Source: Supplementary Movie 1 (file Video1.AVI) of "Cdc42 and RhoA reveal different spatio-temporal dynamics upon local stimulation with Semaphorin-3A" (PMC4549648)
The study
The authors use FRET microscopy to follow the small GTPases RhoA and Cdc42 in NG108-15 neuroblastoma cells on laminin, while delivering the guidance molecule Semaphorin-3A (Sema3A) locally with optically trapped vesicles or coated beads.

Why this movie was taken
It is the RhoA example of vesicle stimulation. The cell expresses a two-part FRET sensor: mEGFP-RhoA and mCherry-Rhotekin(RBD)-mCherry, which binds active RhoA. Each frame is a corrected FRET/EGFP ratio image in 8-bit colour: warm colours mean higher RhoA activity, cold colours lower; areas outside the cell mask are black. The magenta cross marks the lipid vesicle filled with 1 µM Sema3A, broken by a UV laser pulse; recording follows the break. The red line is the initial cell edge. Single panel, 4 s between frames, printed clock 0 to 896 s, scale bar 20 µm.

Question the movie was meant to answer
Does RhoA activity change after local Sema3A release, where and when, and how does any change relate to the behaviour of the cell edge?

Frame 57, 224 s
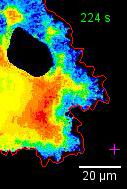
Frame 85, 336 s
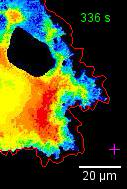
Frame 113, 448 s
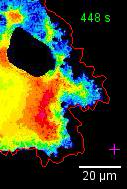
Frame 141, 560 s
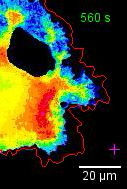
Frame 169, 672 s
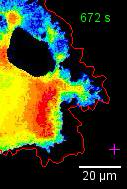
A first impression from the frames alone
A brief stimulus is followed by a late, latch-like RhoA plateau. Seen: the main rise comes at about 210-310 s, minutes after release, and stays high to 896 s. Established: ligand released once from a small vesicle dilutes by diffusion over seconds to tens of seconds at these distances, unless it binds a surface. Inference: the response may have memory, through positive feedback (tension to RhoGEF to RhoA), long-lived receptor signalling, or Sema3A held on laminin or the cell surface. Slow drift or a spontaneous state change remains possible, since there is no pre-release record.

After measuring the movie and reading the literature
RhoA rises in two steps, then partly falls
In one nerve-like cell given a puff of a repulsive guidance protein, a RhoA activity signal rises within a minute or two, rises again at about 4-5 minutes, holds for several minutes and then partly falls, a time course the authors had already plotted as an average of five cells.

What is missing comes first. No washout, receptor block, ligand image or pre-release frame exists for this movie, so neither a latch nor any other mechanism could be tested. All counts below come from one cell.

The first reader saw RhoA activity behind the notch rise late, at 210-310 s, and stay high to the end, and proposed a latch. I converted colours to levels of the 16-step scale and measured the band.

The rise is real and has two steps. In the fixed band 52% is present by about 200 s and 41% is added by 310-350 s. Shifting the box in 75 ways, the early part at least equals the late part in 52. Against this, the top zone and the row crest gain more in the late window. Part of the step near 280 s is cell-wide, though the band's excess still grows.

The plateau is partly as described. It is flat from about 350 to 600 s; then the fixed band keeps about half its gain, and 64 of 75 boxes end below 80%. Following the crest, 70% is kept, and two of three zones stay near their peak to the end. That speaks for the first reader in those zones.

The paper already shows the time course. Figure 5D plots five cells with a fast shoulder, a second rise to 370 s, a level stretch to about 700 s and a fall to about a third of the peak. The text gives only onset and maximum. Figure 4 shows edges only.

I withdraw one claim from my first report, that RhoA lasts as long as the growth cone retracts. Retraction rate does not follow RhoA across nine windows, and area loss is fastest while RhoA falls. Figure 5D agrees.

The puzzle of duration is fair: an estimate with assumed constants puts free Sema3A below 1 pM by 200 s. Bound ligand, lasting receptor signalling or feedback could each fill the gap. So could probe effects in part: the Cdc42 probe rises centrally too, one BSA Cdc42 cell brightens, and a left-edge region far from the vesicle rises more than the band. Slow RhoA peaks after agonist are known in neuroblastoma, and RhoA hysteresis has been tested elsewhere with washout.

My reading is a graded two-step response of minutes that at least partly declines, about 50% likely, cause unknown. The observation is partly right and already plotted; the latch is untested and unlikely.

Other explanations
1. Latch by positive feedback. For: 2 of 3 crest zones hold to the end; such feedback and RhoA/Rac1 hysteresis are measured in other cells. Against: bottom zone and n=5 mean fall; in a check myosin feeds back negatively, giving pulses. Not tested. About 10%.
2. Sema3A held on laminin or cell surface. For: a free-diffusion estimate (10^4 molecules, assumed D 60-100 um2/s, half-space) gives about 30-50 pM at 35 um within seconds and under 1 pM by 200 s. Against: no ligand image; not separable from lasting receptor signalling. About 15%.
3. Probe or optical effect: uneven bleaching of a two-chain sensor, thickness change as the cell shrinks, frame-wide scaling. For: cell-wide step near 280 s, similar central rise with the Cdc42 probe, strong brightening in 1 Cdc42 BSA cell (Fig S2D), a falling blue region and rising left edge far from the vesicle (+15-18%, larger than the band). Against: body falls about 2% while the band rises 10%, so one uniform drift is not enough. About 15%.
4. Spontaneous change. For: no pre-release frames here; spontaneously retracting edges have high RhoA (Fig 2B). Against: unstimulated cells +1.1 um (n=12) versus -5.4 um with vesicles (n=12); the BSA cell in Fig 4D barely moves (n=1); the RhoA BSA cell shows no comparable rise (n=1), though its legend admits a slight increase. About 10%.

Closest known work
PMC4549648 (source, opened): nearest. Same cell, and the two-step rise, plateau and late fall plotted for n=5. What is left: the zone difference in this one cell (top and middle crest hold, bottom falls), n=1, and the untested memory idea.
PMC6708921 (same group, text opened, figures not seen): same assay, RhoA rising in the growth-cone centre, one cell with a series from 100 s before stimulation.
PMC7021812 (opened): RhoA FRET in N1E-115 cells, up by 2.5 min, maximum 7.5-10 min; bath serotonin, called transient.
PMC8520953 (review, opened): reports that Murakoshi 2011, source of this sensor, saw RhoA decay to a small stable elevation in spines after uncaging; original PMC3105377 not openable.
PMC7710677 (opened): Rho/GEF-H1 positive and myosin negative feedback in U2OS; pulses.
PMC4802415 (opened): history-dependent RhoA/Rac1 after PAK inhibition with washout; different cell and stimulus.
PMC3705140 (opened by keyword): NG108-15 collapse modes; no RhoA measurement in passages returned.

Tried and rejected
RhoA as a follower of retraction rate: tested and not supported, withdrawn. Hue alone as the scale, replaced by LUT level. Red-pixel area as timing measure: threshold counting overstates the late step. Single exponential rise: rejected in 4 of 4 band ROIs. One uniform drift: rejected because the body falls while the band rises. Decline as only edge arrival: not enough, since the bottom moving crest also falls, but likely part of it elsewhere.

